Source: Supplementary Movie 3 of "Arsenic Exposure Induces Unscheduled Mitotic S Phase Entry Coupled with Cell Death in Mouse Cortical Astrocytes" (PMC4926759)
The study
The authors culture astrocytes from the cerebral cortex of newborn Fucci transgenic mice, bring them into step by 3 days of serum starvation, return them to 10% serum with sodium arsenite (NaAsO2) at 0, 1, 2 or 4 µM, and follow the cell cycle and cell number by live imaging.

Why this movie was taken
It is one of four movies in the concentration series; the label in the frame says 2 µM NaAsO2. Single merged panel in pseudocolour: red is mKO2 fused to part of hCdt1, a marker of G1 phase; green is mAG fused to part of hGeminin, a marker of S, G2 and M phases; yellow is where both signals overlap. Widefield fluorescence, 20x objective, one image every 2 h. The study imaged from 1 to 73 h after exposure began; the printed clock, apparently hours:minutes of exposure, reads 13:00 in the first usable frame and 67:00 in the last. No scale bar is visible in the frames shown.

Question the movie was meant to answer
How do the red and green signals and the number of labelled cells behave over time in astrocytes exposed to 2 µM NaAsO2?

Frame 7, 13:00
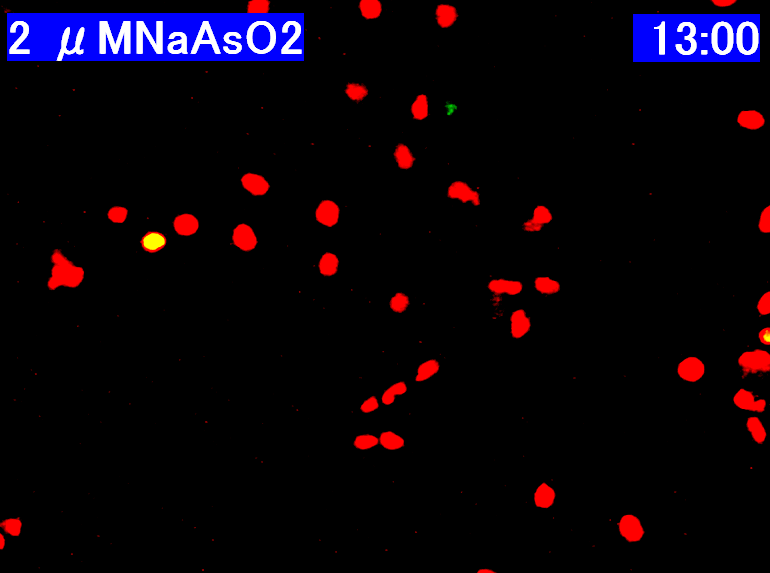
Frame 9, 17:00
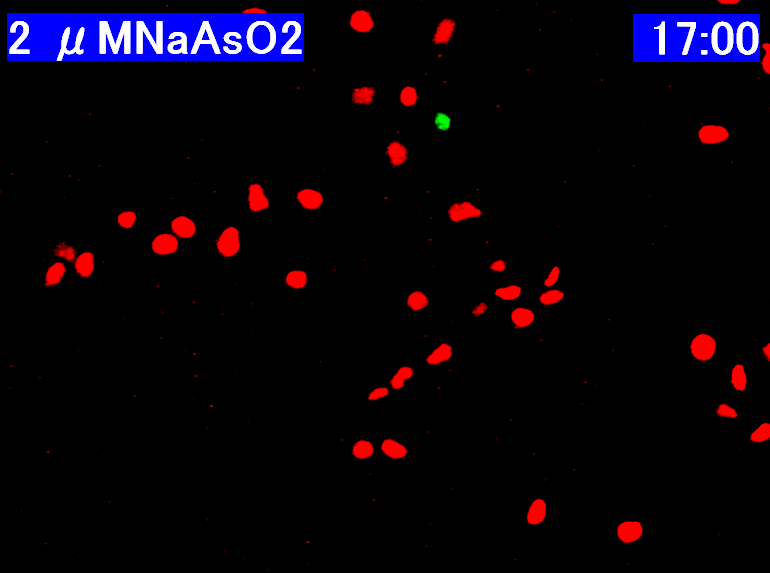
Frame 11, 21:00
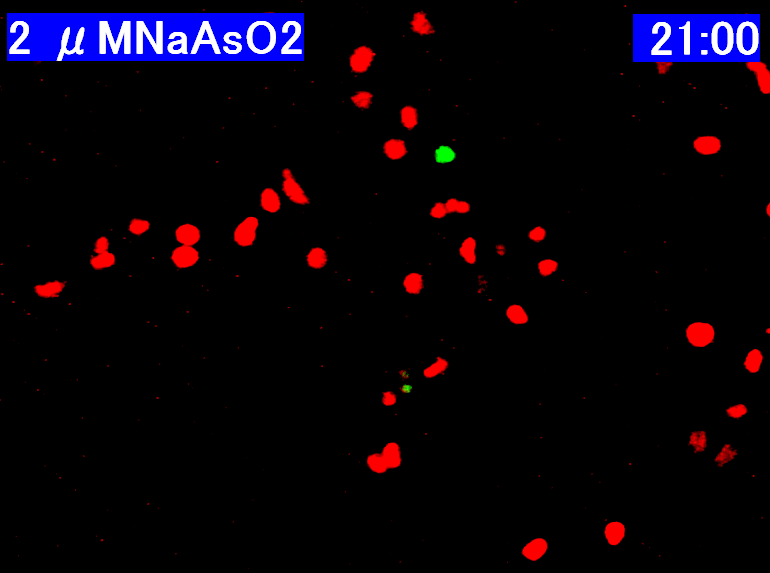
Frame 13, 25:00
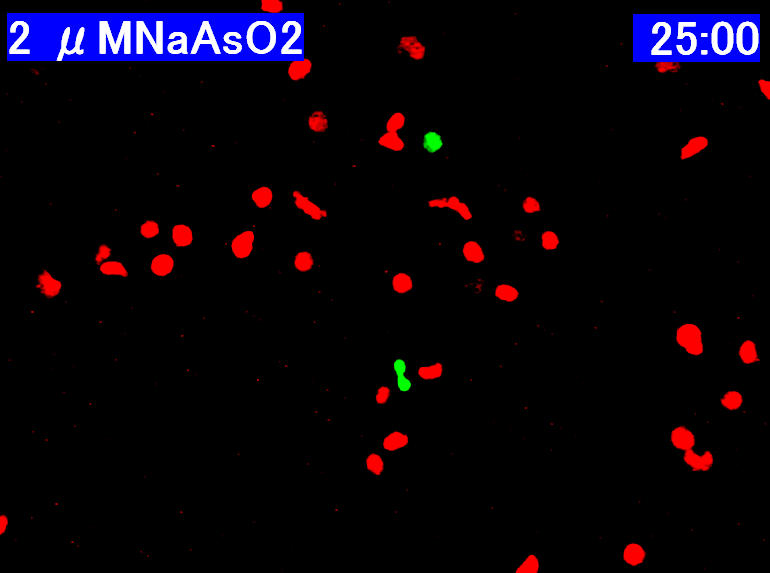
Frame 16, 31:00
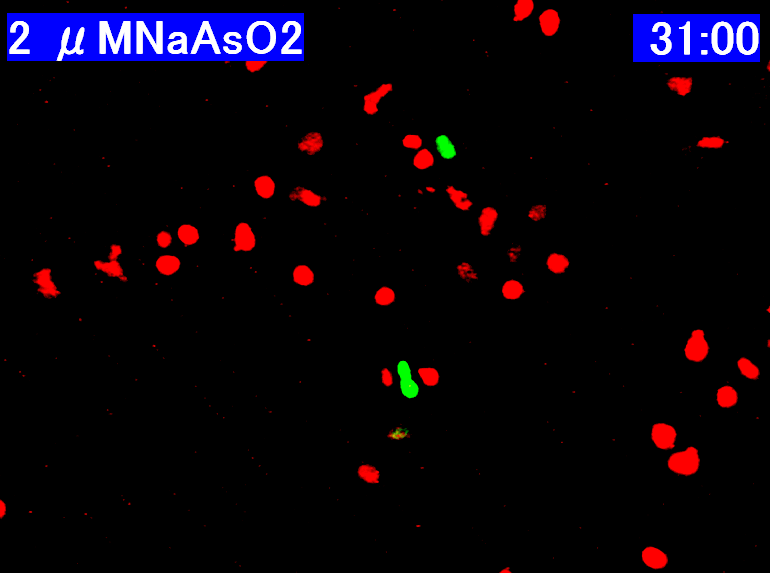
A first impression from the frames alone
Cells that enter S phase later hold hGeminin for a shorter time, so S/G2/M appears to speed up during exposure. Seen: the first cell carries hGeminin from 13 h to about 53-55 h (roughly 40 h). The bilobed cell carries it from 21-23 h to 43-45 h (about 20-22 h), the cell below it from 31-33 h to 45-47 h (about 13-15 h), the pair from 33 h to 47-49 h (about 14-16 h), and the sixth from 37 h to 49-51 h (about 12-14 h). Entry spans about 24 h, yet four of these signals end within about 8 h. The earlier notes stressed only the 20 h and 40 h cells and missed that most holds are shorter than the 20-26 h measured in untreated cells. Inference: cells entering early may replicate under the strongest stress, while later cells may have adapted through thiol defences or arsenite metabolism. Alternatively, the short holds end in death or mitotic bypass, or a common event ends hGeminin in several cells at once. The sample is small, and the first cell's identity after 53 h is uncertain.

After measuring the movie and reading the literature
Shorter late green signals: probably a counting artefact
In the arsenite movie six cells or pairs seem to stay green for less time the later they turn green, but the trend leans on one cell, a similar tendency appears in a handful of untreated cells, and chance pairing of start and end times reproduces it, so it does not show that cells speed up or adapt.

Limits first: end-of-hold death and replicate cultures cannot be tested, because the movies have no brightfield and there is one field per dose.

Astrocytes released from serum starvation enter S phase over many hours, marked by green hGeminin. At 2 µM arsenite the first reader saw the earliest entrant green for about 40 h and later ones for 12-16 h, and suggested adaptation.

The times are right for 6 of 6 named objects: 13-53/55, 21-43, 31-45, 33-47, 37-49 and 55-69 h. Hold falls with entry (rho -0.82, p=0.046).

The selection is incomplete. Frames 1-6 show a cell green from before 1 h to 11 h and three nuclei with brief green from 5-7 h. The paper describes such early signals as unscheduled S-phase entry, significant at 4 µM. Adding the three gives rho +0.47 (p=0.20). Without the one 40 h cell the slope is -0.19±0.14, not significant. Four of six objects hold a flat 14-16 h.

The control shows the same sign: 19 h entry, 20 h hold; 27 h, 20 and 26 h; 37 h, 14 h; 43 h, 6 h. With n=5 this is not significant (p=0.13), and the last track is joined by eye; without it rho is about -0.5. At 1 µM rho is -0.78 (n=8), or -0.55 with all 12 closed tracks. Pooled, 0 and 1 µM give -0.73 (n=13), and the 2 µM slope does not differ (p=0.65). At 4 µM, 3 of 3 cells entering at 47-51 h stay green at least 20 h, opposite to faster progress.

The likely cause is arithmetic. Hold is end minus start; with spread starts and ends in one wave (Fig 4), late starters hold less. Shuffled ends give slopes as steep in 2, 1 and 0 µM. Against this, the five later 2 µM objects end in the order they start, with slopes shallower than every shuffle. That fits a near-constant hold, which is not speeding up either.

Fate is open. The cell below the bilobed one shrinks and vanishes without a red successor; the bilobed object returns as two red nuclei; the pair and sixth have only possible successors.

The paper gives no single-cell hold durations. The nearest work opened, on irradiated HeLa-Fucci cells (PMC4202296), measures green duration by phase at exposure; others find phases uncorrelated (PMC6423720) and arsenite delaying G2 (PMC1570045). What remains is one long-held cell of untested cause.

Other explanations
1. Adaptation shortens S/G2/M (about 3-5%). For: order at 2 µM; medians 16 vs 22 h. Against: control sign, brief early signals, 4 of 6 holds flat at 14-16 h, and 3 of 3 cells entering at 47-51 h in 4 µM green for at least 20 h. Mechanism (thiols, metabolism) wholly untested.
2. A short hold truncated by death, detachment or leaving the field (about 50% for at least one of the objects; compatible with the best explanation). For: 1 object, the cell below, shrinks 378 to 272 px over 39-45 h and vanishes with no red successor. Against: the bilobed object returns as two red nuclei at 47-49 h; possible red successors appear for the sixth (57-59 h) and pair (53-59 h), but a 6-8 h dark gap leaves identity open.
3. Mitotic bypass in the bilobed object (about 15%): two touching nuclei before, two after; division of one lobed nucleus or a binucleate cell fits as well.
4. A common event ends several signals (about 5%). Ends run 43, 45, 47, 49 h, other cells stay green, no repeated frame or jump in frame difference.
5. Arsenite-specific arrest of the first cell (about 20%). For: 40 h against a longest closed control hold of 28 h by frame count. Against: 1 of 1 cell; a 1 µM cell holds 25-57 h.
6. A real condition-independent link of later entry with shorter hold, for example larger cells (about 15%); not separated from the arithmetic coupling here.

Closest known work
Nearest: PMC4202296 (opened, passages): HeLa-Fucci first green-phase duration after irradiation is modally over 48 h if irradiated green, 20-23 h if red, under 15 h unirradiated. Same: per-cell green duration under stress, dependent on timing. Differs: radiation, cell line, acute dose, controls.
PMC6423720 (opened, passages): G1, S and G2 durations uncorrelated in single human cells, even when perturbed.
PMC6095894 (opened, passages): S-G2 duration falls with volume at G1/S in HeLa, not HT29.
PMC1570045 (opened, passages): 5 µM arsenite delays G2 to mitosis in human fibroblasts; the opposite of speeding up.
PMC4926759 (source, opened): same data, no duration analysis.
Left as new: nothing established; only an unreplicated 40 h hold in one cell. Searches 26-29, 33, 34 and 39 found no report of arsenite and hGeminin duration by entry time, a limited search.

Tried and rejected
Thresholds 30 and 150: order of entry kept. Adding dim transients or the left-edge cell to control: slope stays negative, -0.48 to -0.63, none significant. First cell ending at 53 or 55 h: rho unchanged. Splice or global event: rejected. Excluded as censored: 2 µM cell at the clock label (43-51 h), edge cells, the control 29-41 h cell that leaves the field. Choice of 'bright interior' tracks was made by eye; with all 12 closed 1 µM tracks rho falls to -0.55, p=0.065. Linking is uncertain for the dim 1 µM 13-39 h track and the hand-joined control 43-49 h track. Pair nuclei and neighbours may be sisters, so n may be smaller. No test has much power at n=4-8.

